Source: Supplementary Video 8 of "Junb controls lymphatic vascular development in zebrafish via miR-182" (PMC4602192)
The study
The authors inject zebrafish embryos at the one- or two-cell stage with morpholinos (antisense oligonucleotides that lower expression) against junb genes or miR-182, and examine vessel formation in the trunk, mainly in the Tg(fli1:EGFP)y1 reporter line. Controls are a standard morpholino and a five-mismatch version of the miR-182 morpholino.

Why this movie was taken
It is one of four recordings of blood flow in the trunk, made because a disturbed circulation could itself affect vessel formation. It shows one representative living embryo at 72 hours post fertilization, injected with the miR-182 morpholino (12 ng in the related figure). The companion Video 7 shows the five-mismatch control. The view is a single transmitted-light panel with no fluorescence visible; no marker is used to label the blood cells. The printed clock runs from 00:00:00 to 00:00:06, read here as 6 s. No scale bar is visible, and the orientation is not stated for the movie.

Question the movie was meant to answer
Is there blood flow in the trunk of this embryo, and if so, where and how steadily do blood cells move?

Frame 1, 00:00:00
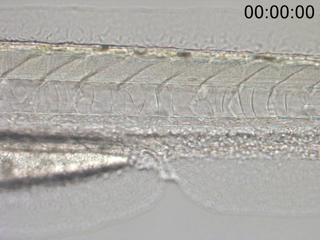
The trunk of this 3-day zebrafish embryo carries its main circulation just beneath the notochord. In normal embryos of this age, the heart drives blood tailward through the dorsal aorta; it returns headward through the caudal vein and posterior cardinal vein, with thin intersegmental vessels linking the two along the somite boundaries. Flow also matters for building vessels, because endothelial cells sense shear stress and blood delivers oxygen. If lowering miR-182 stopped circulation, a vessel defect could be secondary, and this recording tests that possibility.

The axial tissues look well formed. Large vacuolated cells fill the notochord, and slanting boundaries separate regular muscle segments above it. The yolk extension tapers to its end beside the gut outlet, where the ventral fin fold is notched, so the head probably lies on the yolk side and the tail on the other. Directly below the notochord runs a paler strip where the aorta should lie. Beneath it, behind the gut outlet, is a densely granular band that probably includes the caudal vein, its blood cells and the surrounding blood-forming tissue.

Without a label, blood cells stand out only by refraction, and grains alone cannot separate flowing cells from stalled or resident ones. Whether blood is moving is still open; displacement along these vessels would settle it.

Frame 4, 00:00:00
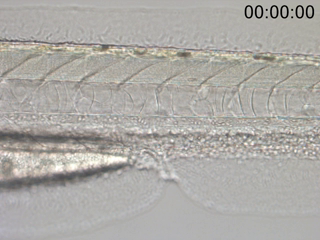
Blood cells are moving tailward through the dorsal aorta, so this embryo has circulation in its trunk. In the strip directly below the notochord, the row of cells shifts away from the yolk side between pictures, by a tenth to a fifth of a muscle segment at a time, while the notochord cell borders and muscle segment boundaries stay put. Whole-body movement or a focus change therefore cannot explain it.

The aortic cells first appear as faint, smeared streaks, then as crisp small ovals, many of them lined up along the vessel. The probable reason is the heartbeat: cells driven fast by ventricular ejection blur during the exposure, and sharpen as flow slows between beats. The shrinking shift from picture to picture fits that slowing, but a repeat of the cycle is needed to confirm a pulse.

Beneath the aorta, the cells in the probable posterior cardinal vein shift the opposite way, toward the head, as expected of returning blood. Single cells can also be followed in intersegmental vessels: one climbs over the notochord just above the gut outlet, and another descends about two segments headward of it. At least some of these vessels are therefore open, with flow in both arterial and venous directions.

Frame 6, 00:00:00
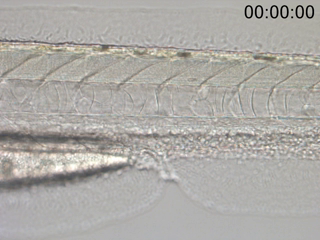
The aortic blood appears to have sped up again, as expected if another heartbeat has just pushed it down the vessel. The separate ovals that lined the strip below the notochord have given way to faint lengthwise streaks, while the notochord cell borders and muscle boundaries remain sharp, so a loss of focus is not the cause. With streaks, then ovals, then streaks all inside the first second, a pulse becomes more likely than a compression effect. Zebrafish hearts at this age typically beat two to three times per second, which would fit, though this short sequence does not give a rate.

The granular band behind the gut outlet changes in texture but keeps distinct grains. Its lower part shifts a short way headward, less than the aorta shifts tailward, so venous blood here moves more slowly, probably because the vein is wider and the pulse has been damped by the smaller vessels in between. Single cells keep climbing in the intersegmental vessel above the gut outlet and descending in the one two segments headward, so blood is passing from aorta to veins across the trunk.

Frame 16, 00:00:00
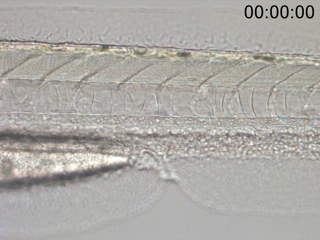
The aortic blood is slowing again, probably because the push from the last heartbeat is fading while the heart refills. The faint lengthwise streaks below the notochord first break into short, elongated marks and then resolve into separate small ovals along the visible vessel. The cells' tailward step shrinks at the same time, from about a quarter of a muscle segment or more to about a tenth between pictures, so this is real deceleration and not a compression artefact.

This is the second slow phase, so the fast-slow cycle has now repeated, strengthening the case for a heart-driven pulse. Both slow phases fall within the first printed second, implying more than one beat per second if the clock runs in real time. The cells do not stop between these beats; in zebrafish, the elastic outflow tract normally helps sustain flow while the ventricle fills.

In the posterior cardinal vein above the yolk extension, cells keep stepping headward without a matching streak-to-oval switch, consistent with steadier venous flow. In the second intersegmental vessel behind the gut outlet, several cells climb one behind another from the aorta, while the next vessel tailward carries a file of cells downward. These probably act as an arterial and a venous intersegmental vessel.

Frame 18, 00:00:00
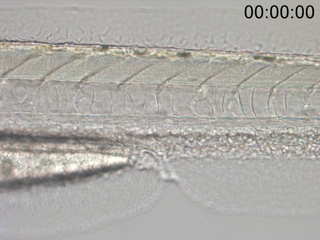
The heart has probably ejected again, driving a third fast phase through the dorsal aorta. The ovals below the notochord dissolve into faint lengthwise streaks from one new picture to the next, while the notochord and somite boundaries remain sharp. The ovals seem to hold still before this only because the video repeats a picture, so no standstill of aortic blood is shown.

Blood speeds up more abruptly than it slowed in the previous interval. That asymmetry fits a heartbeat: ventricular contraction raises pressure quickly, and flow then decays as the blood runs off into the vessels downstream. The streaks replace ovals both above the yolk extension and behind the gut outlet, so the whole visible aorta responds nearly together, as expected because a pressure wave travels much faster than the cells.

The veins show no comparable surge: cells in the posterior cardinal vein and, more slowly, in the lower caudal band continue headward. Single cells also descend over the notochord in the first intersegmental vessel behind the gut outlet and climb in the second, so neighbouring vessels here carry blood in opposite directions.

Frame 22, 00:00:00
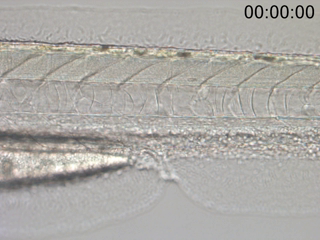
Aortic blood stays fast through most of this interval, then begins to slow as the latest ejection fades. Faint streaks persist below the notochord before short, separate marks return at the end, repeating the earlier deceleration and strengthening the case for a heartbeat-driven pulse.

The caudal venous region now appears to respond too. Its distinct grains lengthen along the body axis in the last frame, especially in the lower part of the band, just as the aortic marks sharpen. Venous blood is probably speeding up slightly after the aorta, as expected if the pulse arrives late through connecting vessels or the heart draws blood in while refilling. Venous flow therefore may not be fully damped, although a single smeared frame needs repetition.

Over the notochord, a single cell descends step by step in the first intersegmental vessel behind the gut outlet, while cells in the next vessel tailward jump upward by about a quarter of a segment as the aorta surges. The ascending vessel thus seems to receive the arterial pulse directly.

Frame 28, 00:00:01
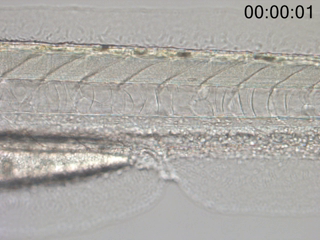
Aortic flow has run down for a third time, so the heartbeat-like cycle continues. The short marks below the notochord become separate small ovals, both above the yolk extension and behind the gut outlet. They keep stepping tailward by about a tenth of a muscle segment between new pictures, so aortic flow becomes slow at the end of the beat but does not stop. Three slow phases within about one printed second imply at least two beats per second if the clock runs in real time, within the usual range for this age.

The stretched grains in the lower venous band shorten into rounder ones as the aorta stays slow. This fits a brief, delayed venous surge that is now fading, but one such episode does not establish its timing.

The single cell in the first intersegmental vessel behind the gut outlet completes its descent over the notochord and reaches the level of the aorta. Three segments headward of the outlet, another cell creeps downward far more slowly, so perfusion differs strongly between intersegmental vessels.

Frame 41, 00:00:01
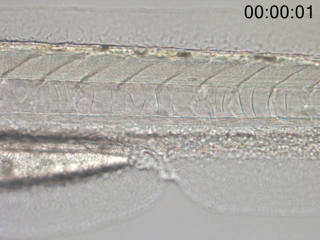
The heart drives one complete pulse through the dorsal aorta and probably starts the next. The slow ovals below the notochord smear into lengthwise streaks almost at once, stay smeared for roughly half the interval, return briefly as short marks and small ovals, then streak again. This abrupt start and later slowing match the earlier beats, so the rhythm looks regular so far, and a compression artefact is now an unlikely explanation for the whole cycle.

While the blood cells are blurred, thin slanted lines stand out across the aortic strip and stay in place. They are probably the lower arms of the chevron-shaped muscle segment boundaries, lying over the vessel.

The third intersegmental vessel behind the gut outlet, which had carried a downward file of cells, runs almost empty, while the ascending vessel in front of it still carries cells. Cells are therefore shared unevenly among these narrow vessels, probably at the branch points of the dorsal longitudinal vessel. In the caudal venous band, the lower grains seem slightly stretched around the time the aorta slows, weakly supporting a delayed venous surge.

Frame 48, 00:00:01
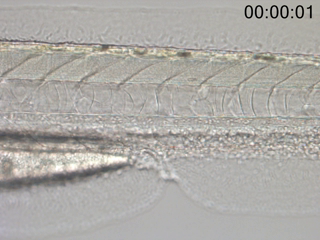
The aortic blood slows for a fifth time as the push from the latest heartbeat runs down. Lengthwise streaks persist below the notochord for about the first half of the interval. The blood cells then sharpen into separate ovals, both above the yolk extension and behind the gut outlet, and stay sharp to the end. Five slow phases span four cycles in under two printed seconds, so if the clock runs in real time the heart beats more than twice per second, with no skipped beat so far.

Repeated tailward pulses along this whole stretch argue that the aorta is open and that the heart drives it effectively despite the miR-182 morpholino. Whether speed or cell number is reduced would need measurement against the control.

The caudal venous band changes texture without a clear surge as the aorta slows, so the proposed venous delay gains no support here. Cells are entering the nearly empty third intersegmental vessel behind the gut outlet again, from its dorsal end, and move down it. The slow cell three segments headward of the outlet is nearing the aorta level, so even this sluggish vessel is open.

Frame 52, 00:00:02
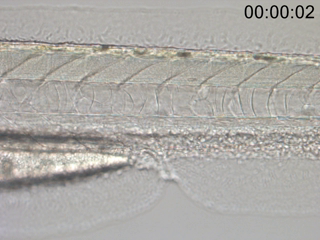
The heart has probably ejected again, sending another fast pulse through the dorsal aorta about two printed seconds into the recording. The ovals below the notochord first step tailward by about a tenth of a muscle segment while staying distinct, and then dissolve into lengthwise streaks. Blood therefore still creeps forward just before the surge, so flow late in the beat is slow but not stopped. The slanted lines over the aorta show up again as the cells blur, and the streaking appears both above the yolk extension and behind the gut outlet.

The caudal venous band does not surge with the aorta. Its grains stay distinct, and the lower ones look, if anything, rounder as the aortic cells streak. This fits venous flow that is slower and lags the arterial pulse, as the earlier stretching hinted, but the difference is small.

Behind the gut outlet, two cells climb the second intersegmental vessel while those in the third move down. Its neighbours' opposite flow supports an arterial and a venous vessel side by side.

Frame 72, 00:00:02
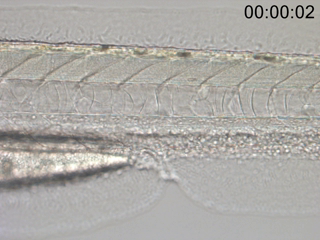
The heart probably delivers two pulses through the dorsal aorta in this interval. Blood cells below the notochord stay smeared at first, slow into short marks and then distinct ovals, smear again, and slow once more into ovals, both above the yolk extension and behind the gut outlet. The two slow phases look alike, so these beats give no sign of an irregular rhythm. Counting both, seven slow phases span six cycles in under three printed seconds, still more than two beats per second if the clock runs in real time. Aortic perfusion is therefore sustained over successive beats in this embryo.

The third intersegmental vessel behind the gut outlet, nearly empty earlier, now fills with a close file of four or five cells moving down toward the caudal vein. A single cell also descends the first vessel behind the outlet. Intersegmental flow thus continues while its cell content changes within a second or two.

The caudal venous grains change texture, but by eye their stretching does not follow the aortic slowing consistently, which weakens the proposed delayed venous surge.

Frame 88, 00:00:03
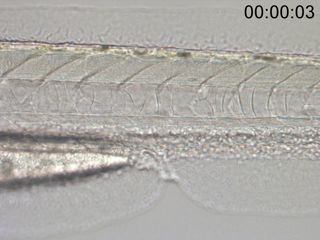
The heart sends one full pulse through the dorsal aorta and has probably ejected again by the end. Slow ovals below the notochord dissolve into lengthwise streaks, return as short marks and then separate ovals, and smear once more. The slow phase is brief. Counting it, eight slow phases span seven cycles in just over three printed seconds, still above two beats per second in real time and without an obvious missed beat.

The caudal venous band also varies. Its lower grains lengthen as the aorta begins to slow, look rounder when the aortic ovals return, and are stretched again at the end, while the aortic cells are still streaked. Venous flow is therefore probably mildly pulsatile, lagging the aorta by part of a beat, with its fast phase overlapping the arterial one.

Blood also crosses the trunk dorsally. In the longitudinal vessel above the muscle, cells run headward from the ascending intersegmental vessel at the gut outlet toward a descending one two segments away, which returns them to the posterior cardinal vein. A slow cell again enters the vessel three segments headward of the outlet.

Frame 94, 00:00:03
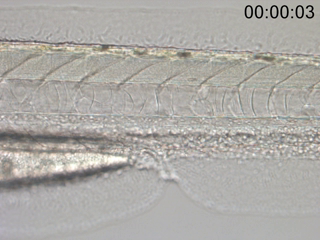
The aortic blood slows again as the latest ejection fades, giving a ninth slow phase. Faint streaks below the notochord break into short marks and then separate ovals, both above the yolk extension and behind the gut outlet. Nine slow phases span eight cycles in under four printed seconds, so the heart still beats above twice per second if the clock runs in real time.

The caudal venous pulse gains support. The lower grains are longest while the aortic streaks break up, then become rounder as the ovals appear, repeating the order of the previous beat. Venous blood therefore probably peaks slightly after the aorta, although the change is small.

The upper part of that band, by contrast, largely keeps its pattern, apart from spots where intersegmental vessels drain through it. It is probably resident tissue, perhaps part of the blood-forming caudal tissue, so the venous lumen is likely the lower part, where cells drift headward. In front of it, two cells descend the first intersegmental vessel behind the gut outlet, close together, while a pair climbs the second.

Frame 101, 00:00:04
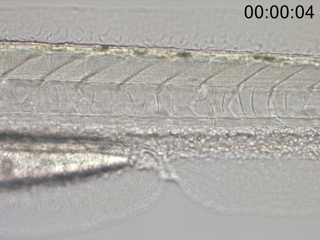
The heart has probably ejected again, ending the ninth slow phase about four printed seconds into the recording. Separate ovals below the notochord lose their outlines, then give way to faint lengthwise streaks that persist to the end, both above the yolk extension and behind the gut outlet. The rise takes only a small fraction of a second, as in earlier beats, and the slanted lines over the aorta again stand out while the cells blur.

The caudal venous pulse now shows its rising phase. Grains in the lower band stay rounded as the aortic cells begin to blur, then lengthen along the body axis while the aorta is still fast; the upper band largely keeps its pattern. Venous flow therefore probably begins to rise shortly after the aorta, so its fast phase overlaps the arterial one rather than waiting for it to fade. Whether pressure transmitted from the arteries or cardiac suction drives this remains a guess.

The pair of cells in the second intersegmental vessel behind the gut outlet continues to climb, and the cells in the first reach the aorta level from above, so both directions of crossing persist.

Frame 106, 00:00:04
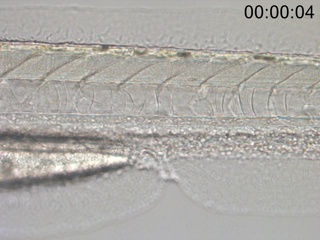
The aortic blood slows for a tenth time as the latest ejection fades. Faint lengthwise streaks below the notochord first break into short marks, then resolve into separate ovals above the yolk extension and behind the gut outlet. Ten slow phases span nine cycles in a little over four printed seconds, so the heart still beats at slightly above two per second if the clock runs in real time, with no obvious pause. The embryo therefore keeps driving blood through this stretch of trunk.

The caudal venous pulse completes its falling phase. The lower grains are still lengthened while the aorta streaks, then look rounder as the aortic ovals appear, so any lag behind the aorta is probably a small part of a beat.

Over the notochord, one cell moves down the first intersegmental vessel behind the gut outlet, and several move down in single file two segments farther tailward. The fixed bright patches among the notochord cells are a separate matter: they belong to the notochord, while the blood cells slide past them.

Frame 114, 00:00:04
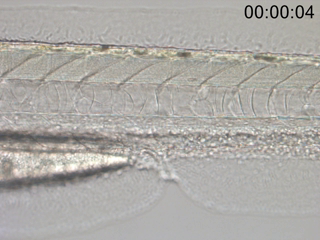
The heart probably ejects again, and the push is already fading by the end, so an eleventh slow phase is beginning in the dorsal aorta. Slow ovals below the notochord give way to lengthwise streaks, which last through most of the interval before short, separate marks return, most clearly behind the gut outlet. Well-rounded ovals have not yet reappeared, and the marks still step tailward by about a third of a muscle segment between pictures, so the aortic cells are slowing but still fairly fast. Ten cycles now fit within five printed seconds, a steady rate of at least two beats per second if the clock runs in real time.

In the caudal venous band, the lower grains start compact and rounded, then blur and lengthen while the aorta is fast, and remain drawn out as the aortic marks return. This repeats the small venous lag, while the upper band largely keeps its pattern.

Cells in the second intersegmental vessel behind the gut outlet leap upward by about a quarter of a segment between pictures near the end. The arterial pulse therefore reaches these narrow vessels while the aorta is still moving fast.

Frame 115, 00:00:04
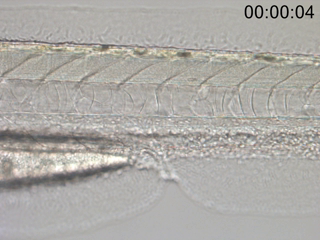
The aortic blood keeps slowing as the latest ejection fades, so the eleventh slow phase is now better established. The short marks below the notochord become smaller, more separate ovals, both above the yolk extension and behind the gut outlet, and step tailward by about a fifth of a muscle segment, while the notochord cell walls and slanted muscle boundaries stay fixed. This continues the deceleration that had just begun and adds no new beat to the count.

Venous blood is still moving at this point. In the posterior cardinal vein, along the lower edge of the pale strip above the yolk extension, the cells step headward by about a third of a segment, now farther than the aortic cells move tailward. Grains in the lower caudal band look drawn out rather than compact. Both fit the small venous lag seen in earlier beats, with the vein still fast as the aorta slows.

Over the notochord, cells shift upward in the second intersegmental vessel behind the gut outlet and a little downward in the third, so blood keeps crossing the trunk between beats.

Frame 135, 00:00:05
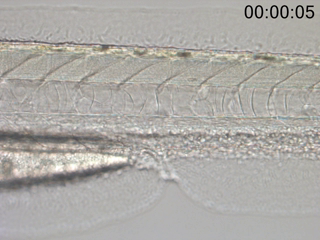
The heart drives another full pulse through the dorsal aorta and has probably ejected again by the end. Separate ovals below the notochord, sharp as the eleventh slow phase finishes, smear into lengthwise streaks, return as short marks and small ovals, then streak once more, while the notochord walls and muscle boundaries stay fixed. Twelve slow phases now span eleven cycles in just over five printed seconds, still slightly above two beats per second if the clock runs in real time. The sustained rhythm argues against stalled aortic flow in this embryo, though normal speed cannot be judged without the control.

In the caudal venous band, the lower grains look most drawn out late in the aortic fast phase and as short marks return, then rounder once the aortic ovals are clear. This again fits a weak venous pulse lagging slightly behind the aorta.

A dense file of cells again descends the third intersegmental vessel behind the gut outlet, supplied at its top by cells drifting tailward along the dorsal longitudinal vessel from the ascending vessel in front. That makes a complete loop from aorta, over the notochord and muscle, back toward the caudal vein.

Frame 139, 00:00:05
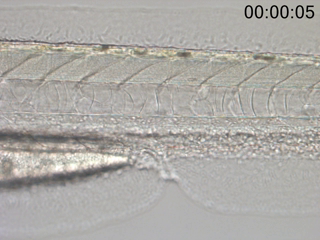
The aortic blood slows for a thirteenth time as the push from the latest heartbeat fades. Faint lengthwise streaks below the notochord break into short marks and then separate ovals within a small fraction of a second, while the notochord walls and muscle boundaries stay fixed. The ovals appear above the yolk extension and behind the gut outlet at about the same time, so the whole visible aorta decelerates nearly together, just as it accelerates together. Thirteen slow phases now span twelve cycles in under six printed seconds, still above two beats per second if the clock runs in real time.

The lower grains of the caudal venous band keep changing, and some look slightly drawn out as the aortic ovals appear. This is compatible with venous blood still moving late in the beat, but the change is too small to strengthen the proposed lag.

Cells continue to climb the second intersegmental vessel behind the gut outlet and to descend the third. Their opposite movement does not reverse as the aorta slows, so each vessel keeps one direction through this part of the beat.

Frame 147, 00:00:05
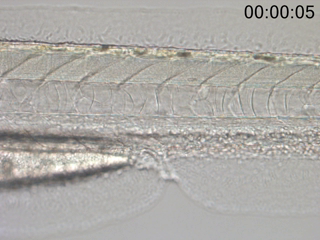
The heart has probably ejected again, ending the thirteenth slow phase and driving another fast pulse through the dorsal aorta. Separate ovals below the notochord persist briefly, then dissolve into lengthwise streaks both above the yolk extension and behind the gut outlet. The aorta is still streaked for most of the interval, with short marks only starting to return at the end, so this beat adds no new slow phase to the count.

In the lower caudal venous band, grains stay fairly compact as the aorta first streaks, then become drawn out while it is still fast. This repeats the rising phase seen about four printed seconds in and supports a weak venous pulse that starts slightly late and overlaps the arterial one.

The third intersegmental vessel behind the gut outlet thins out again to one or two descending cells, while others still climb the vessel in front of it. Three segments headward of the outlet, the second slow cell is close to finishing its descent; it has taken far longer than the brief descents behind the outlet. Cell supply therefore fluctuates in a single vessel and differs between neighbours, even though the aortic pulse is regular.

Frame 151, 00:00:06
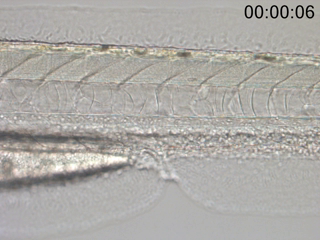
The aortic blood slows for a fourteenth time as the latest ejection fades. Lengthwise streaks below the notochord break into short marks and then small separate ovals, above the yolk extension and behind the gut outlet, while the notochord walls and muscle boundaries stay fixed. Fourteen slow phases span thirteen cycles in about six printed seconds, or 2.2 beats per second if the clock runs in real time, with no missed beat: each cycle lasts 0.40 to 0.49 s.

The lower caudal venous band still looks drawn out lengthwise as the aortic ovals return. Over the whole recording, the venous pulse follows the aortic one by about a tenth of a second, so the small lag is now well supported.

Blood therefore moves through this embryo's trunk in a sustained, probably heart-driven rhythm: tailward in the aorta, headward in the posterior cardinal and caudal veins, upward in some intersegmental vessels and downward in others. The boundary just headward of the gut outlet is the one place in view where no crossing cells appear. A vessel defect here could not be blamed on absent flow, but reduced speed or cell number remains possible without comparison to many controls.

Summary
In a 3-day zebrafish, the heart normally drives blood tailward through the dorsal aorta, and veins beneath return it. Here, unlabelled blood cells do this visibly. In the aorta under the notochord they run tailward in repeated pulses, smearing into lengthwise streaks when fast and sharpening into ovals when slow, while notochord walls and muscle boundaries stay fixed. Fourteen slow phases span thirteen cycles in about six seconds, or 2.2 beats per second if the clock runs in real time, with no missed beat. Speed rises abruptly to roughly nine muscle segments per second, then falls to between one and two before the next beat, but never to zero; pauses seen when stepping through the video are repeated pictures. Headward flow returns through the posterior cardinal vein and, more slowly, the lower caudal band, pulsing weakly about a tenth of a second after the aorta. The upper caudal band is mostly resident tissue. Between these, single cells climb some intersegmental vessels, run along the dorsal longitudinal vessel and descend others, closing arteriovenous loops.

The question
Yes, blood flows in this trunk: in the aorta, the veins, the dorsal longitudinal vessel and most of the intersegmental vessels in view. Aortic flow is pulsatile but sustained; streaks at 00:00:00, ovals at 00:00:02, short streaks at 00:00:04 and ovals at 00:00:06 sample the cycle. Venous flow is steadier. Intersegmental flow is uneven: some vessels carry files of cells, others a single cell now and then. The companion mismatch control shows the same pattern, with a pulse near 2.0 beats per second, the same slow but unstopped aortic flow between beats, and intersegmental cells moving both up and down, some more slowly than here. The standard-morpholino embryo beats near 2.5 per second. The movie therefore answers the question well for this embryo: absent circulation cannot explain a vessel defect in it. One embryo per group cannot exclude a modest change in speed or cell number.

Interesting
First, neighbouring intersegmental vessels behind the gut outlet carry blood in alternating directions: down, up, down. In wild-type zebrafish trunks, arterial and venous intersegmental vessels tend to alternate along one side (PMC6737902), so this suggests that artery-vein remodelling has proceeded despite the morpholino. My confidence in the directions is high, in normal patterning moderate, because left and right vessels overlap in this view. Confocal imaging of fli1:EGFP with an arterial reporter, scored over many segments, would test it.

Second, cell supply to one vessel fluctuates. The third vessel behind the outlet runs empty at about 1.5 s and carries four or five cells a second later, although the heartbeat is regular. Uneven splitting of cells where the dorsal vessel branches is the likely reason. Confidence is moderate. Tracking gata1:dsRed cells at the branch points, with a plasma dye, would separate missing cells from missing flow.

Third, at the boundary just headward of the gut outlet no cell crosses in six seconds. That vessel may be absent, closed, out of focus, or open but carrying only plasma. My confidence in any defect is low. Microangiography in fli1:EGFP embryos, compared with the mismatch control, would show whether it is perfused.

